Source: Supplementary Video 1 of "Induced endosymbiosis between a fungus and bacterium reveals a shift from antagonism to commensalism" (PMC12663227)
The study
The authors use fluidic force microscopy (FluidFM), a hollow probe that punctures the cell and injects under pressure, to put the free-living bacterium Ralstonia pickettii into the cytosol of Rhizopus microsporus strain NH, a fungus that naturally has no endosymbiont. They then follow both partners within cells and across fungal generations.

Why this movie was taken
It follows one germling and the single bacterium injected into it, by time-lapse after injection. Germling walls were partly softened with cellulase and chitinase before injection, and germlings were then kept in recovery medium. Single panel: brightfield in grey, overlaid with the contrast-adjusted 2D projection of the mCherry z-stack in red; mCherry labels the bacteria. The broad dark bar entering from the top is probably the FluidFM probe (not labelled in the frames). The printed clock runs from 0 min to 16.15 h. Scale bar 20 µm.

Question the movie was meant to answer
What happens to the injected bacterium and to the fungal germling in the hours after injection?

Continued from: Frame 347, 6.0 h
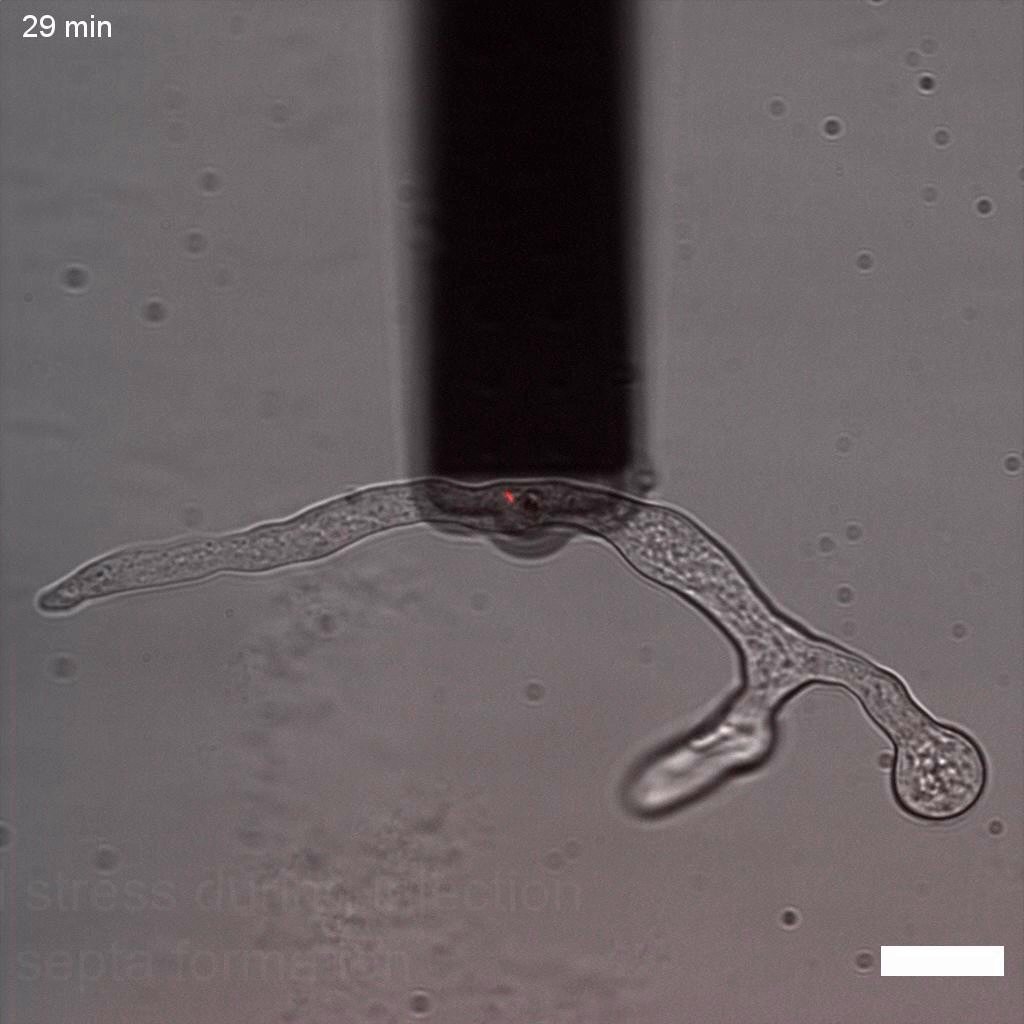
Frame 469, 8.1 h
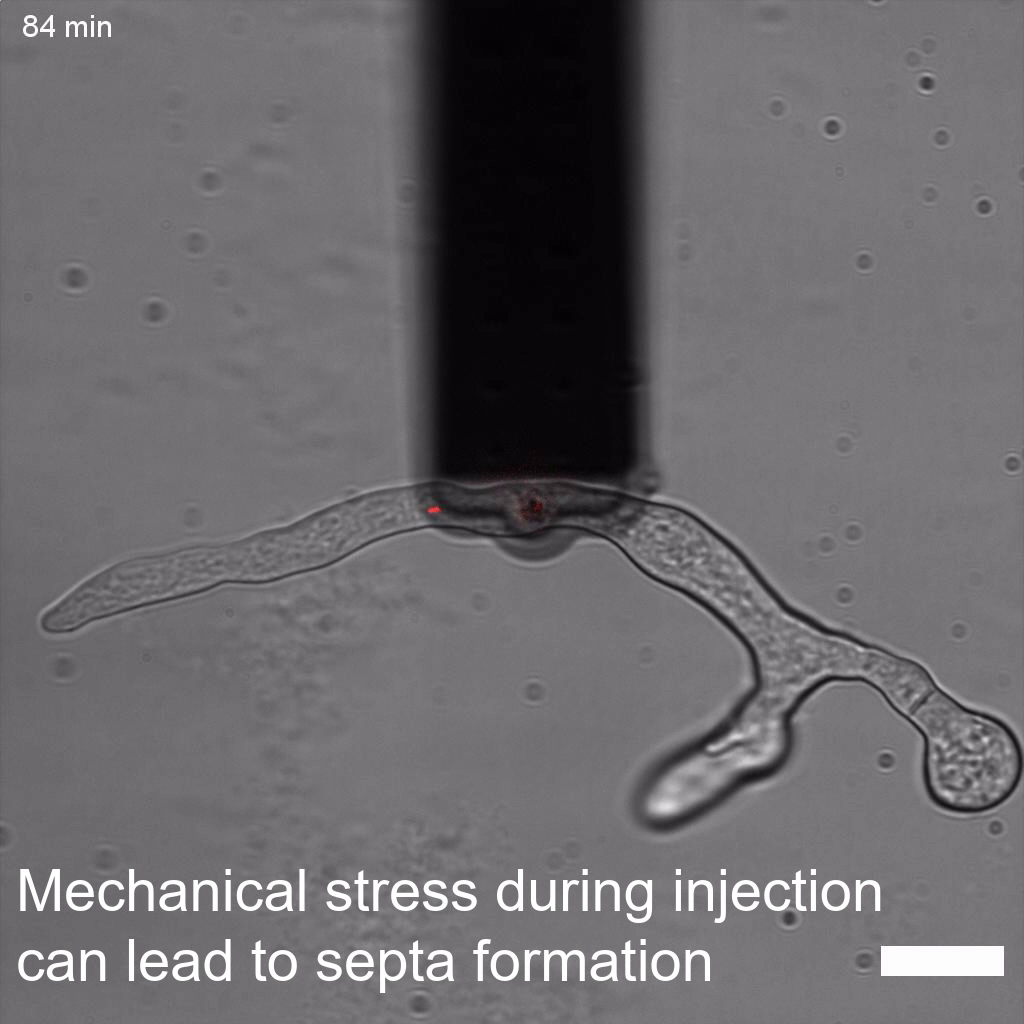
The germling is compartmentalising and probably regaining turgor while its tips remain paused. A thin transverse line crosses the neck beside the rounded spore body: it was absent at 29 min, is faint at about 50 min, and reaches from wall to wall by 56–62 min. With the caption about stress-induced septa, this is probably a new cross-wall. It could isolate the body from damaged cytoplasm, though any pores are unseen. Elsewhere in Mucorales, septa form by inward wall growth.

The tube walls become smoother and the body moves outward steadily, by about 5 µm in 55 min, as the tube straightens; the branch and far tip do not clearly lengthen. This fits recovering turgor better than tip growth, although probe forces could contribute.

The injected bacterium leaves the puncture region, drifting about 12 µm toward the far tip over 55 min. It moves unevenly, covering about half that distance between 50 and 56 min. This fits weak, intermittent cytoplasmic flow, not sustained fast streaming, and weakens the idea of a confining pocket. It remains one rod about 2 µm long without clear division. Hazy mCherry at the probe tip is probably bacteria in the probe, but released label is possible.

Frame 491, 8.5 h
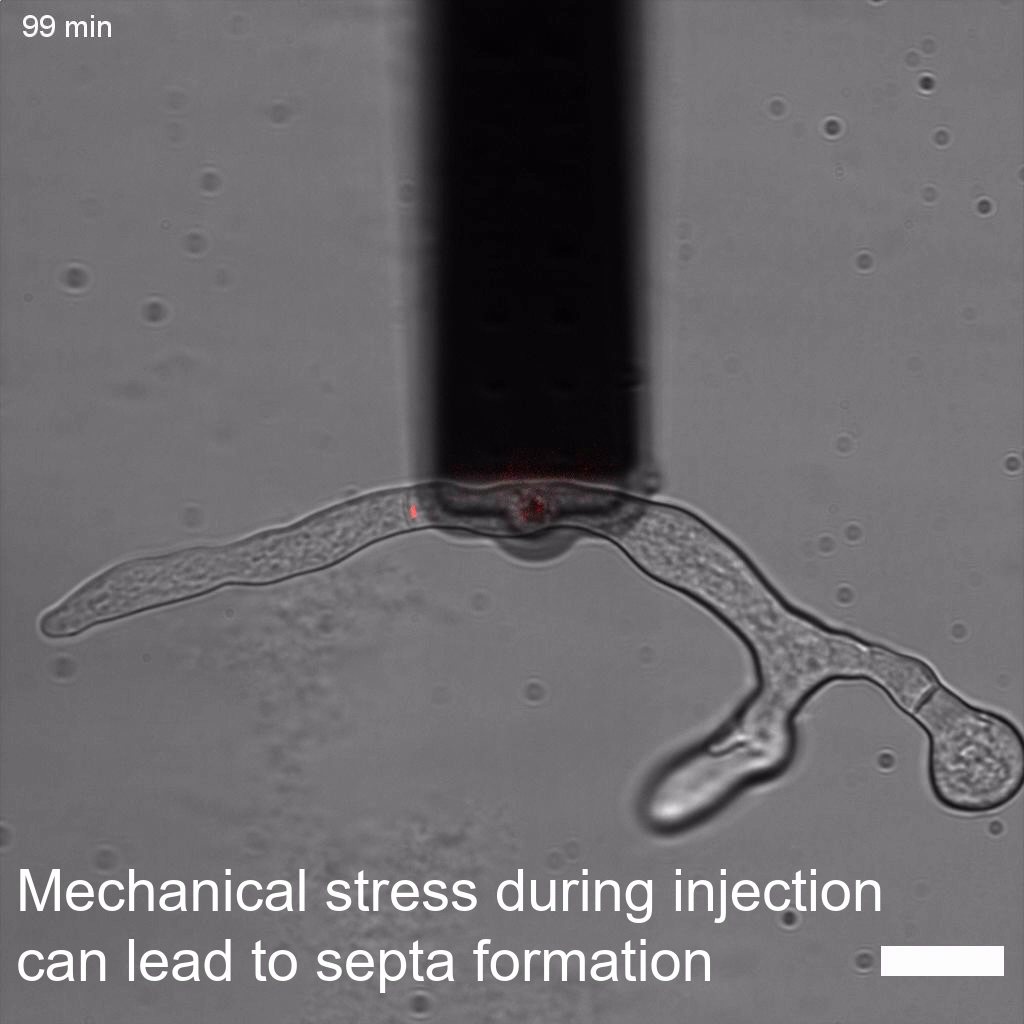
The germling is adding more cross-walls while both tips stay nearly paused. The partition beside the spore, already reaching from wall to wall by about an hour, looks thicker and sharper by 99 min; added wall material would explain this, although focus also changes its contrast. At the other end of the neck, next to the branch junction, a small bright ingrowth sits on one wall and enlarges slightly between 84 and 99 min. It is probably the start of a second neck septum, growing inward. Together the two would cut off a short neck compartment. The contents on both sides of the finished partition remain granular, so neither compartment looks emptied.

The injected bacterium stays on the puncture side of the neck and creeps another 3–4 µm toward the far tip. That is about the same average rate as before, consistent with weak flow but also with slow, hindered diffusion. It moves from side to side and ends crosswise, so it still seems free in fluid. A faint transverse boundary appears beside it at the probe's edge, possibly another septum, but too indistinct to be sure. There is still one rod and no division.

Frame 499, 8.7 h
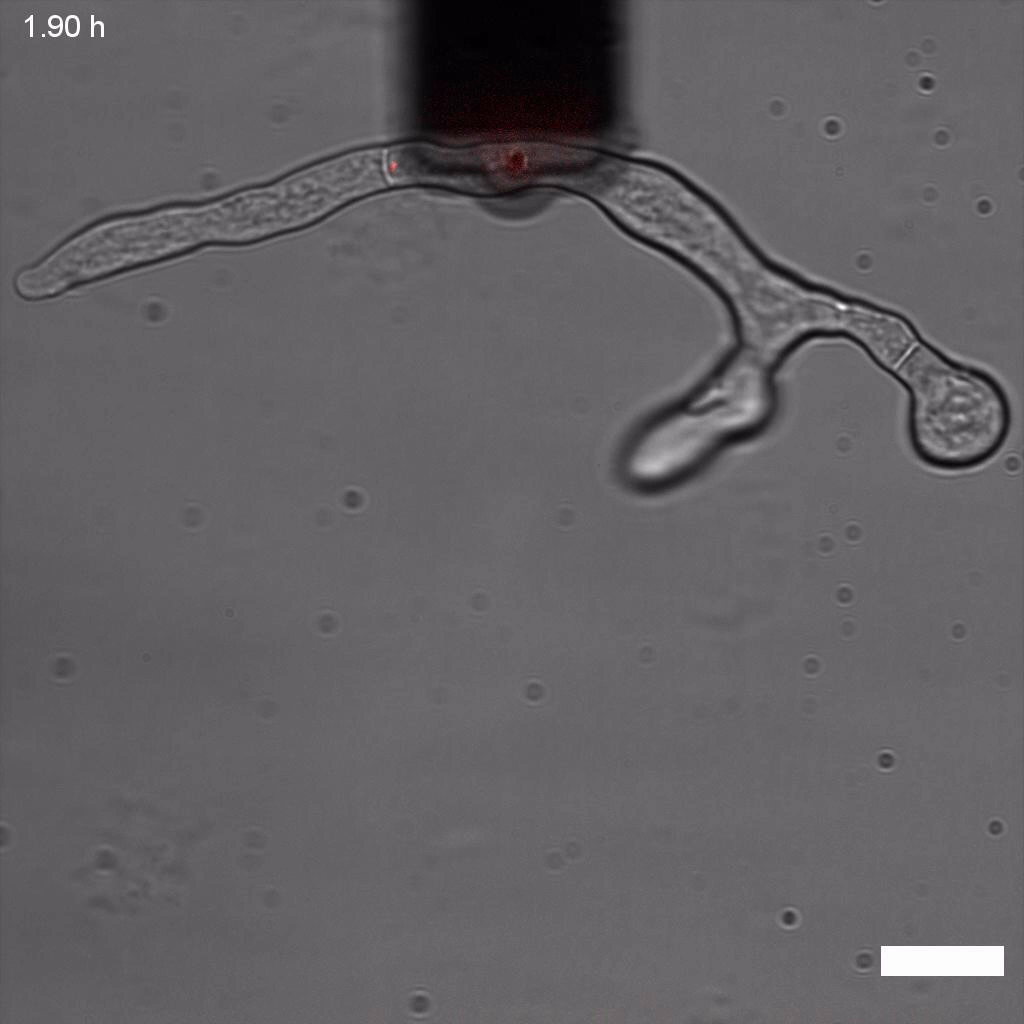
The germling has now probably walled off its punctured region from both the far tube and the spore, with the bacterium inside it. The faint boundary I hesitated over at 99 min is a sharp cross-wall spanning the tube by 1.90 h. It moved with the hypha, so it is very probably a septum, although sharper focus may exaggerate its maturation. The wall beside the spore is straighter and complete-looking too, and the ingrowth at the junction end of the neck is larger but does not yet clearly cross the tube. Fungal cross-walls commonly confine damage, which is probably their role here, but any remaining pores cannot be resolved. No wall is visible at the base of the old branch, so the branch probably still shares cytoplasm with the punctured tube.

The bacterium lies against the puncture side of the far septum and has barely advanced, so this wall probably blocks its drift. It remains one signal, smaller and dimmer, perhaps from orientation or focus. A single bacterium is present as these walls form, so bacterial crowding is an unlikely cause and injury a likelier one.

The whole germling and probe appear about 55 µm further across the field; this repositioning is not growth. The far tip has advanced by little more than a micrometre at most.

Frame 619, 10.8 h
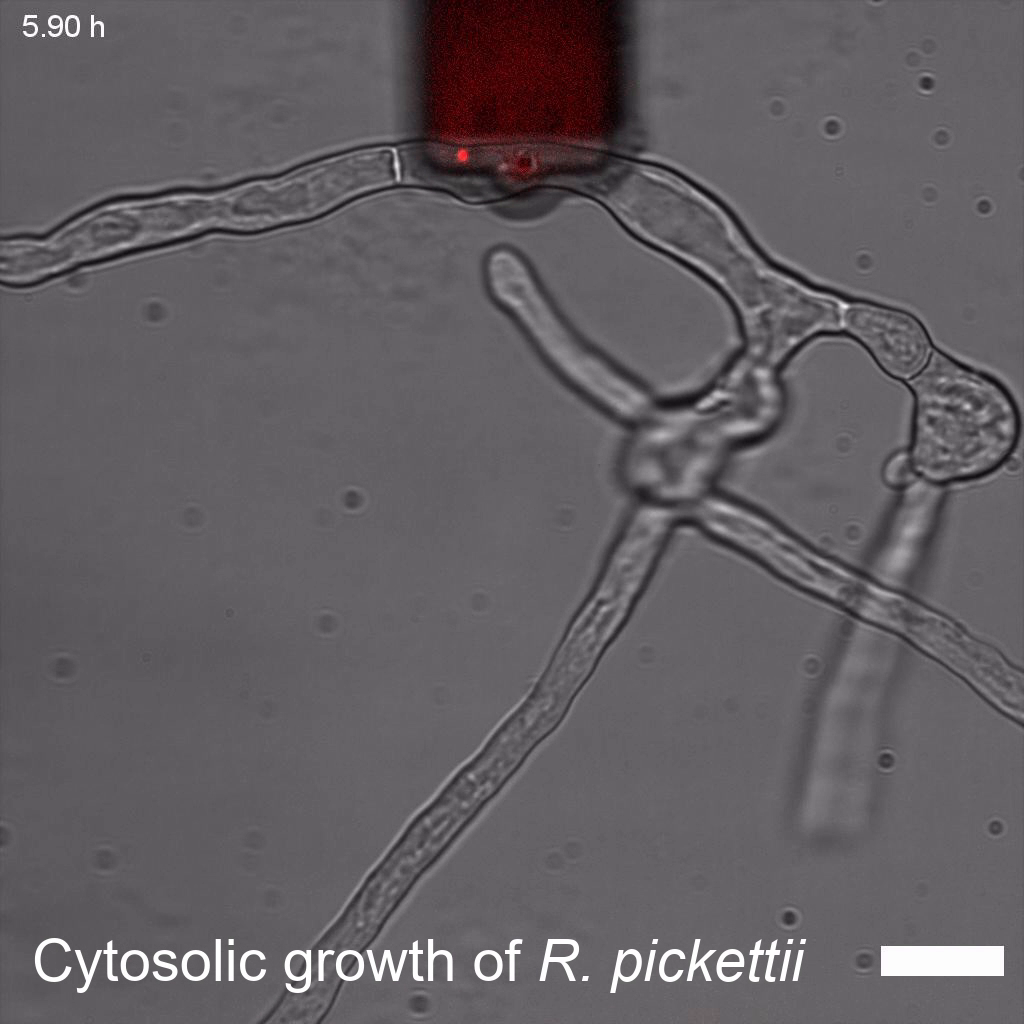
The germling restarts polarised growth, including from the injected segment itself, while the bacterium persists and slowly enlarges. The far tip extends by about 2.15 h and soon leaves the field. By 3.15 h the old branch has put out three new hyphae, one of which lengthens by roughly 70 µm in 45 min. No wall is visible between the puncture and this branch, so the wounded compartment probably recovered enough turgor and vesicle delivery to build new tips. The upper new branch soon slows, and the walled-off spore body sends out its own tube by 5.15 h.

The ingrowth at the junction end of the neck crosses the tube by about 2.40 h, leaving a short compartment between two neck walls. The wall on its spore side later bows toward the spore, probably from unequal pressure. Contents beside the puncture coarsen, then turn pale and smooth, perhaps as cytoplasm moves into the new hyphae or vacuoles expand; degeneration is possible.

The bacterium moves back up to about 12 µm from the far septum and wanders near the puncture, so no steady flow holds it there. It lengthens from about 2 µm to about 2.5 µm by 5 h, consistent with early growth, without clear division. One labelled object appears in the medium for a single frame at 5.15 h, so loose bacteria exist outside. The probe's stronger mCherry may reflect reservoir growth or scaling.

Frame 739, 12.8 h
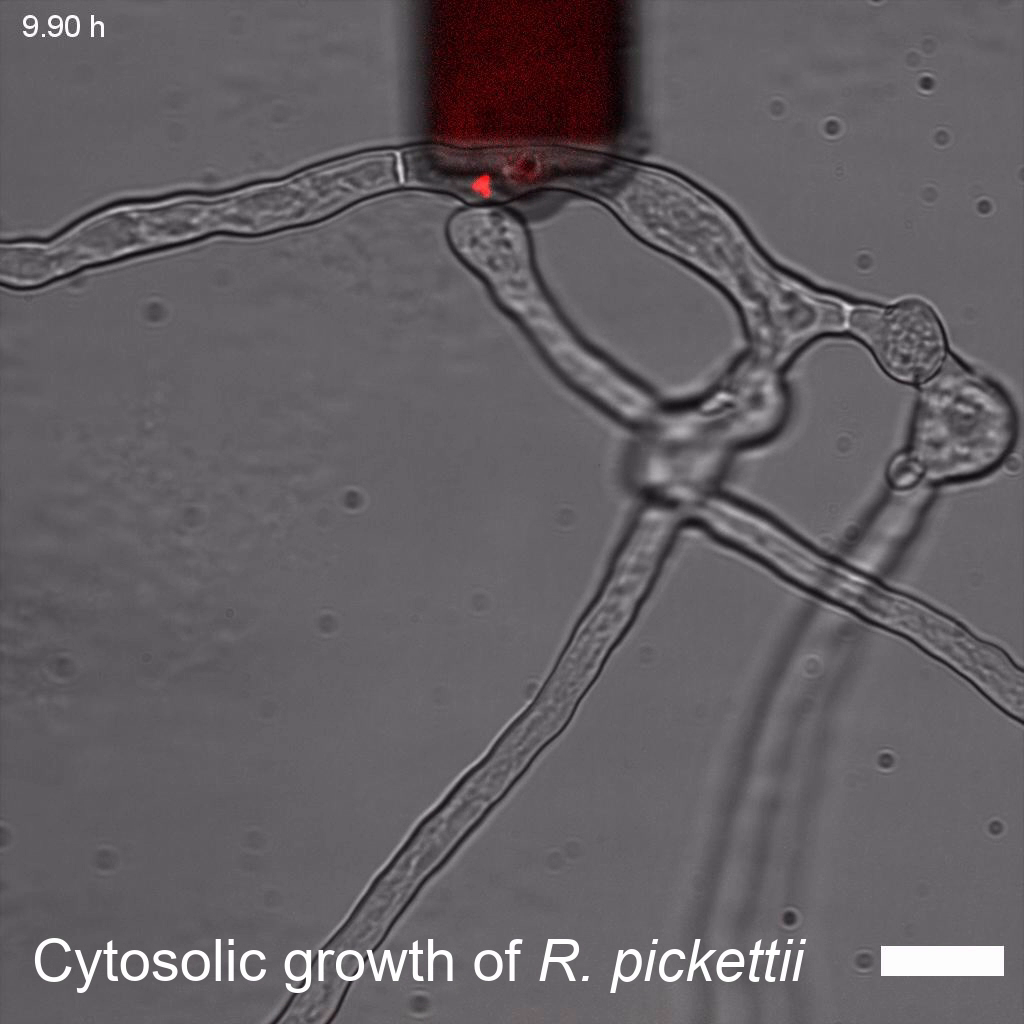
The injected R. pickettii is probably now multiplying inside the walled-off segment, slowly. One compact mCherry focus at 5.90 h by the printed clock stretches to about 3.4 µm by 7.15 h, shows two lobes by about 7.9 h, reaches about 5 µm by 8.90 h, then folds into a clump about 3 µm across. Its projected area rises about 2.5-fold in four hours, a doubling roughly every three hours. Daughter cells staying together would explain this, as injected E. coli does in this fungus (PMC11560845), and it supports the caption's "growth". The projection cannot give a count, and tilt adds scatter. The clump sits beside the probe, so proliferation remains local.

The fungus meanwhile grows unevenly. The tube from the spore body extends at least 30 µm in half an hour, then bends sideways. The upper branch advances only about 8 µm before meeting the punctured hypha, where its tip swells to about 12 µm, probably because wall expansion continues after forward growth is blocked; fusion is not shown.

The short neck compartment, closed by a wall at each end, bulges and rounds up around its granular contents, perhaps through unequal turgor or by resistant-cell formation. Granules return to the pale stretch beside the puncture, weakening my suggestion of degeneration.

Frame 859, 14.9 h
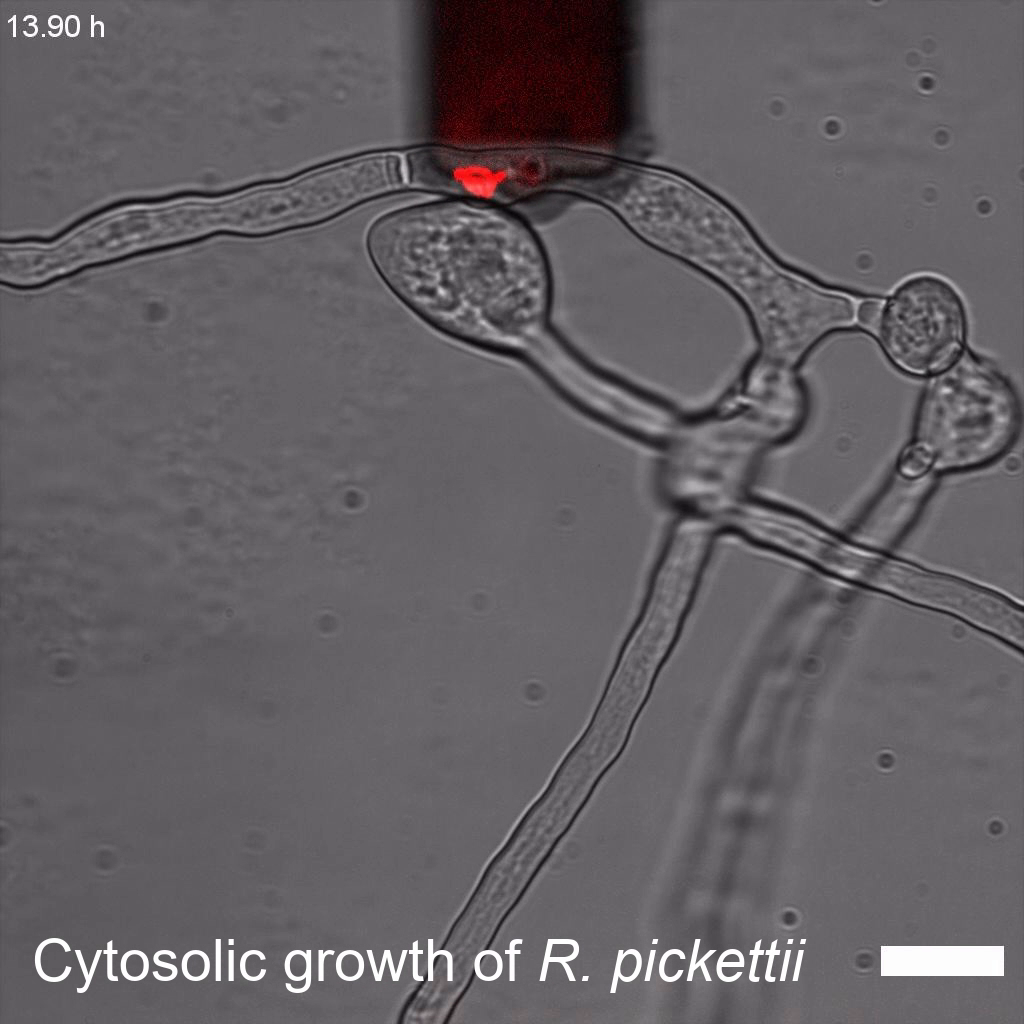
The injected R. pickettii is now clearly proliferating inside a fungal segment that stays intact. Between 9.90 and 13.90 h by the printed clock, the mCherry clump broadens from about 3–4 µm to about 8 by 5 µm. The projected area grows roughly fourfold, suggesting one doubling every couple of hours, though pile-up and blur prevent a count. The probe's own mCherry does not brighten alongside, so scaling alone is an unlikely cause. The daughters remain clustered near the puncture, so weak cytoplasmic flow or confinement probably limits their spread. One labelled object appears in the medium for a single frame at 10.90 h, so not every bacterium nearby is inside the fungus. Granules persist in the segment, and no collapse accompanies the growth.

A second thin line appears at 13.65–13.90 h just beyond the far septum, on the side away from the bacteria. It is probably another wall being laid behind the first, though the cause is not shown.

The blocked branch tip balloons to roughly 30 by 22 µm, fastest after about 11.9 h. Its stalk looks pale and smooth while the swelling fills with granules, so cytoplasm probably moves forward as turgor expands new wall. The mCherry clump stays outside it. Pressure from this swelling may displace the nearby hyphae. The neck compartment becomes nearly spherical with a crisp boundary, strengthening the resistant-cell idea without proving it.

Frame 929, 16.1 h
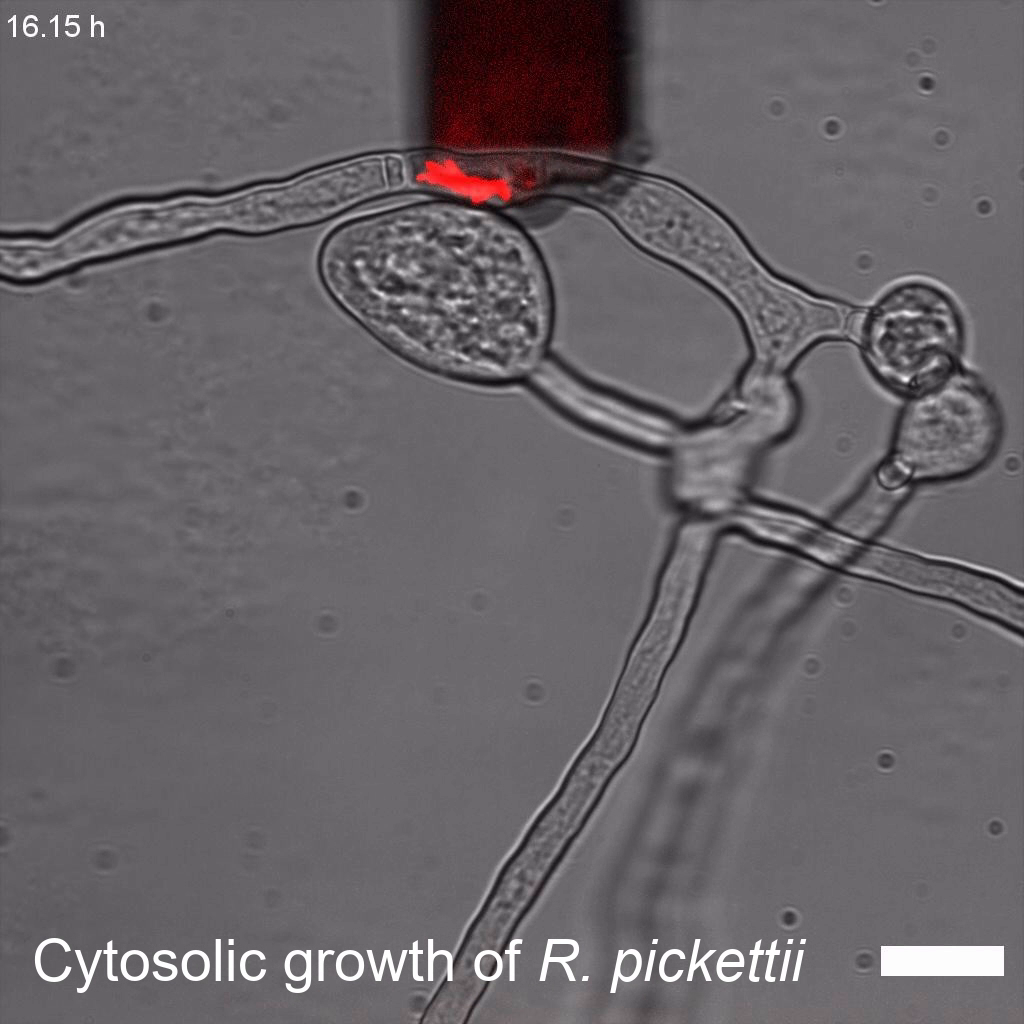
The injected R. pickettii population keeps growing and now spreads along its segment. Between 13.90 and 16.15 h by the printed clock, the mCherry mass lengthens from about 9 to 15 µm, almost all of it toward the far-side septum, ending about 2 µm short of it. It narrows only slightly, and its projected area rises about 1.7-fold. Continued division, with daughters pushing along the free axis, probably explains this; crowding or pressure from the swelling hypha next to it may add to the shape change. No labelled bacteria appear beyond the septum or in the new branches, although no wall is visible between the puncture and the old branch. Distance, weak flow and clumping may therefore keep them out of it.

The far septum is now clearly double, two walls about 3 µm apart enclosing a thin slice of tube. The fungus thus reinforces this boundary while bacteria approach it, but whether they trigger this is unknown.

The blocked branch tip expands to roughly 38 by 28 µm by 15.4 h, then levels off, perhaps as turgor or wall yielding declines. The spherical neck compartment enlarges slightly, to about 15 µm, and its granules coarsen.

The fungus thus stays intact while carrying proliferating bacteria, but spread into its other compartments is not shown, and resealing without the probe remains untested.

